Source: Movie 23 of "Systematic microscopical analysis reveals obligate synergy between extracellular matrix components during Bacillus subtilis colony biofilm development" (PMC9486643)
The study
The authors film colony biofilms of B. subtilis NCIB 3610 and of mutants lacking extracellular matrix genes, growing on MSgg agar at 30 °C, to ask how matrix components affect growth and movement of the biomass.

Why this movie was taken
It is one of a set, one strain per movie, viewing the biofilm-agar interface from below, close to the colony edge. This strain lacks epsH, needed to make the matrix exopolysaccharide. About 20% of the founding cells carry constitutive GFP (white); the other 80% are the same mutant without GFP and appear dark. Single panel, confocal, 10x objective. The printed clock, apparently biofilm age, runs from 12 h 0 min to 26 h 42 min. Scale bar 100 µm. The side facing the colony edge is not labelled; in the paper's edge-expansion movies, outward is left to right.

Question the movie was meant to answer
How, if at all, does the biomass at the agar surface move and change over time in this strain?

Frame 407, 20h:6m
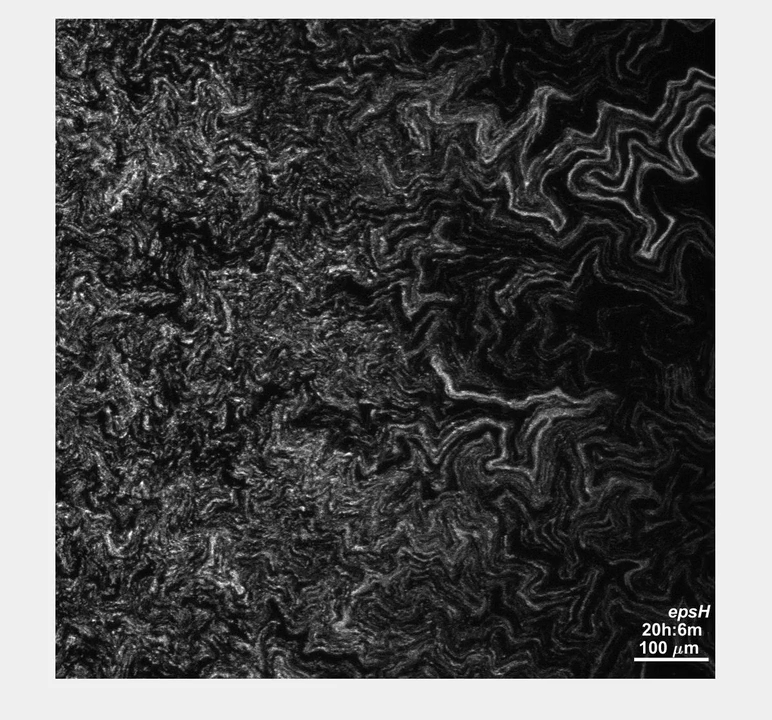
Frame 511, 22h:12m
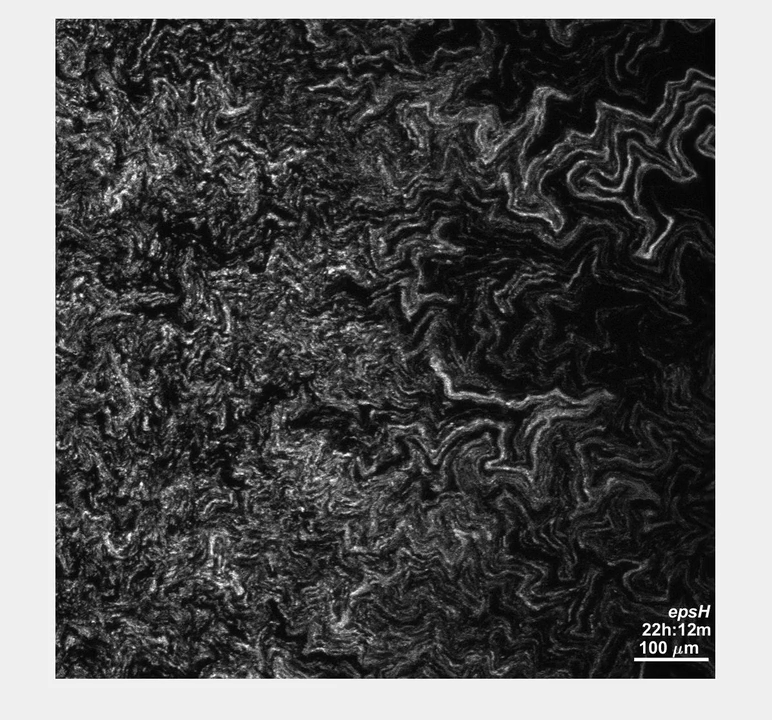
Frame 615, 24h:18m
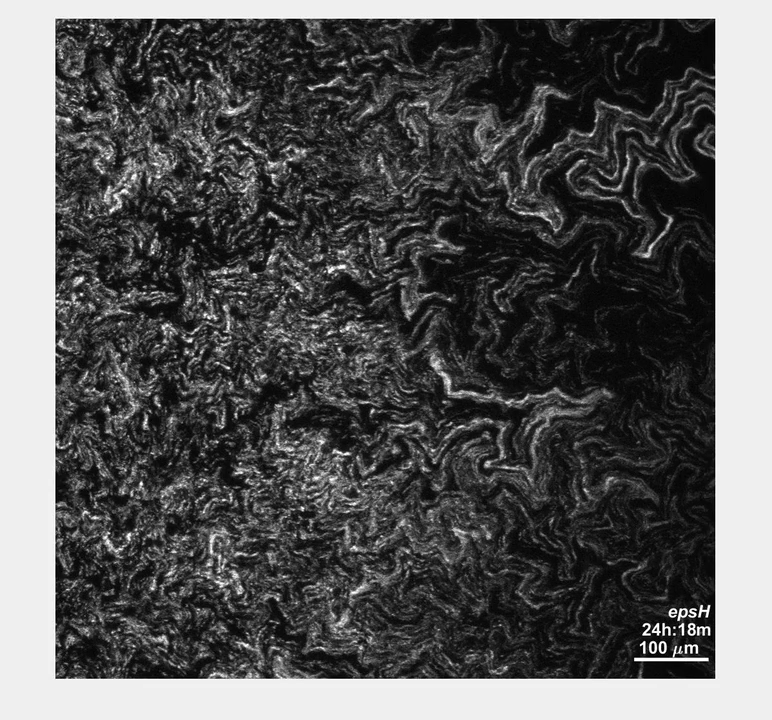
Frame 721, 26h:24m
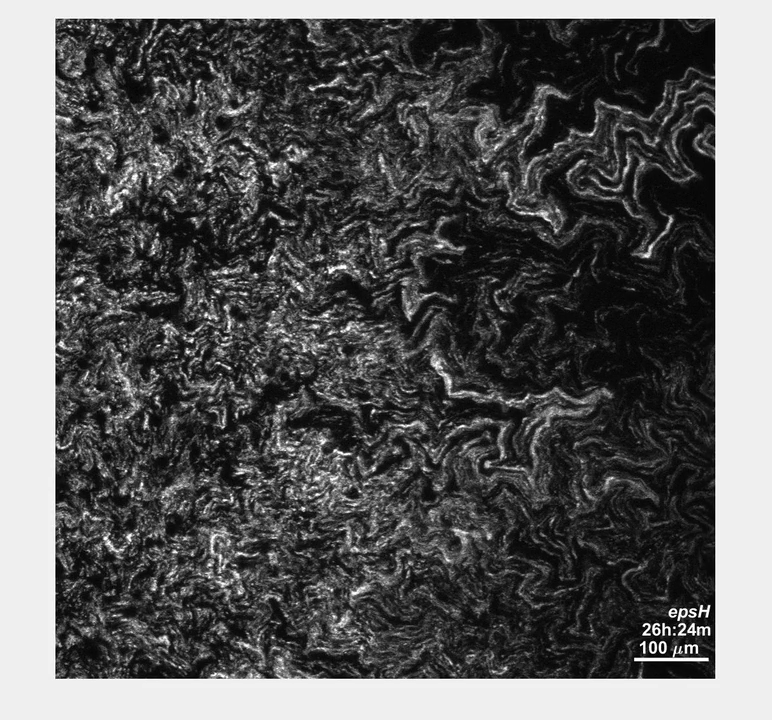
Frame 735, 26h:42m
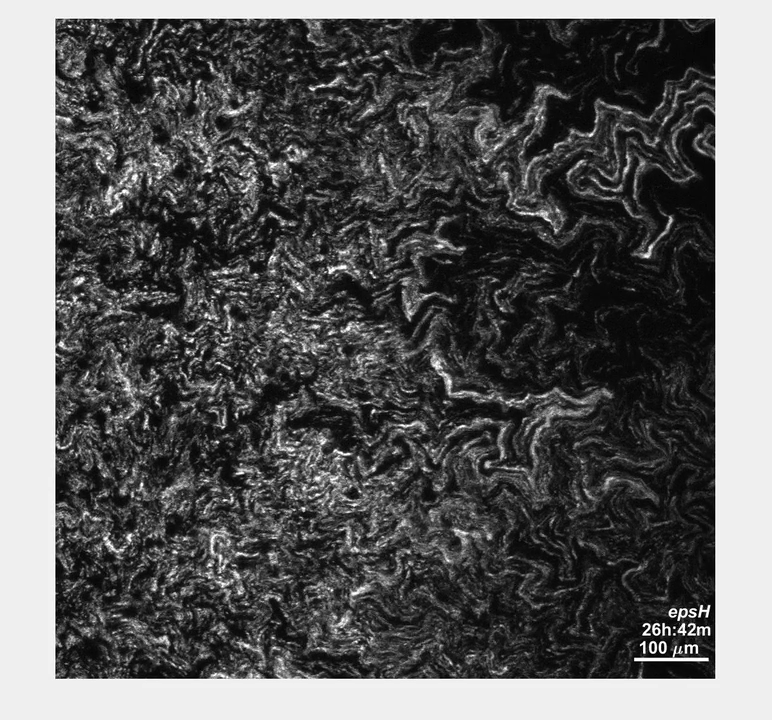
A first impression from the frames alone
Some dark gaps sit at fold hinges, and at least one is wedge-shaped or triangular. Seen in frames: a small dark wedge sharpens between converging strands by about 20-21 h and persists. Another compact gap beside a bend deepens until the end. The notes treat the gaps as scattered and rounded, without linking their sites to fold geometry. Established knowledge: where directions of aligned rods cannot match, the layer has orientational defects, and in gliding Myxococcus layers holes tend to open at the three-fold type. Inference: stress or poor packing at hinges may select where cells leave the plane, die or are replaced by unlabelled neighbours. Only a few gaps can be judged by eye, so the association could be chance.

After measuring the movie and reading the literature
Dark gaps show no clear tie to folds
In one film of a bacterial mat lacking its sugar matrix, 97 of 210 final dark gaps were already dark at the start, and those that darkened later were not measurably closer to faults in cell alignment than comparable spots and at most slightly favoured bends.

Two things first. No second label, death dye or z-stack was available, so what any gap is made of is untested. And the test the idea needed, whether later gaps lie near earlier alignment defects, gave no convincing link.

Bacillus subtilis grows on agar as chains that fold as they lengthen. In this epsH movie 20% of founders glow. The first reader saw dark gaps at fold hinges, one wedge-shaped, and proposed that stress or poor packing there selects them.

The example is real: one pocket beside a hairpin near pixel (445,242) goes from dim strands at 12 h to compact and dark by about 20 h, and stays. It is one of 210 patches. Its triangular shape was judged by eye; the shape filter called a patch at this site compact and round. Global drift, focus, saturation and bleaching do not explain it.

Tracing back in native frames, 97 of 210 patches were already dark at 12.6 h and 134 at 17.4 h, against 17% of random sites. Roughly half are therefore best read as places between labelled lineages, one of the reader's own refutations.

For the 76 still bright at 17.4 h, distance ranks to half-integer defects were 0.44-0.54 around a chance 0.5. A planted association of 30% would have been found in 92% of trials at n=58. An earlier positive result (p<0.001) came from images that registration had warped at hole sites.

Not everything points my way. Local bending in epsH is slightly high at the finest scale at all three times (ranks 0.55-0.57, z 1.8-2.1), and 0.63 (z 2.4) for 29 round patches at 12.6 h. In the other mutants one result leans toward -1/2 defects (z -2.2) and one away from +1/2 (z 2.0). These are uncorrected among dozens of overlapping tests, and mapping is imprecise by several pixels. A weak hinge preference in epsH remains possible.

In tapA, sipW, tasA and tapAtasA, 170 of 435 late patches are round. The 122-140 still bright earlier show no preference for defects or bends (ranks 0.46-0.53). In four close-ups (two sipW, two tasA) they open amid labelled strands. Lift-off, fluid, gas, lysis or dimming all remain possible. bslA was only viewed; wild type was not opened.

The nearest paper opened, PMC6533293, reports lift-off near -1/2 defects in chaining B. subtilis; Myxococcus work reports holes there. In the source paper I found no text on the holes; Fig. 7A shows dark spots in older wild type.

Verdict: gaps and one pocket seen; selection by fold geometry not supported; cause unknown.

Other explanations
Defect- or hinge-selected opening (first reader): for, one clear hairpin pocket; the weak bend excess in epsH; initial -1/2 result (median 8.0 vs 12.5 px, p<0.001, sigma 4, n=25). Against, that result is absent at sigma 5-6 and in native frames; the bend excess is absent from the four other mutants (0.50-0.51 at sigma 4). About 20-25%, weak effect only.
Registration artefact for the early -1/2 result: for, a check shows tiny regions stretched over future holes, manufacturing bends; the effect is gone in native frames. About 85%.
Unlabelled lineages: for, 97 of 210 dark from 12.6 h. Against, the remaining 113 darken in place, and in the four sipW/tasA close-ups (2 each) round holes open in tissue with labelled strands. Explains roughly half of epsH patches.
Lift-off, fluid or gas pocket, lysis or GFP loss: all compatible with the late round holes, none tested.
Focus drift or bleaching: unlikely globally; local focus change is not excluded.

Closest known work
Nearest opened: PMC6533293 (passages). Chaining B. subtilis; buckling makes +1/2 and -1/2 defects, with vertical lift-off near -1/2 defects in simulation and SEM at 35 h. Same: organism, chains, folds, defects choosing where cells leave the plane. Differs: lift-off, not dark gaps; no epsH. What is left as new here is only a negative: no convincing defect link for dark gaps in one epsH movie and four other mutants.
PMC11754464 (passages opened): Myxococcus; cites earlier work that -1/2 defects favour holes. Same: holes and defects. Differs: gliding cells without growth.
PMC9486643 (source, opened): same movies, no gap analysis found.
PMC13343845 and PMC7823598: seen only as search listings, not opened; cannibalism and agar-side topography could bear on the holes' cause.

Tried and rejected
Registered-image test: new gaps nearer -1/2 defects, p<0.001 at sigma 4; also higher distortion at gap sites at several settings. A check: nearer at sigma 3-4 (p<0.001 at 17.4-18.6 h; p=0.04 and 0.06 at 12-12.6 h), not at sigma 5-6; over 975 dark sites, distance did not predict deepening (rho -0.05 to 0.03). A check: in warped images distortion was raised in epsH, sipW and tapAtasA, defects nearer in tapA and tasA at sigma 4, pooled +1/2 z -2.7. All rest on images that a check shows to be warped at hole sites, so they were replaced by a check.
A check results outside |z| 1.96: epsH bend z 2.1, 2.0 and 2.4 (round); other mutants, all new patches, -1/2 sigma 6 z -2.2 (towards) and +1/2 sigma 9 z 2.0 (away). 54 epsH/other comparison rows were printed, overlapping and uncorrected; I treat these as unproven, not as absent.
Dropped from earlier draft: 89% dark by 18 h (warped) and 'darken mainly at 17-22 h' for all patches. Onset medians of 19-22 h also come from warped images. Leftward clustering used warped early frames to choose new holes and is provisional. Limits: smoothed mapping has pixel correlation only 0.29-0.39, so errors of several pixels blur sigma 4; patches were chosen because dark at the end; no native time-reversed control; one movie per strain.

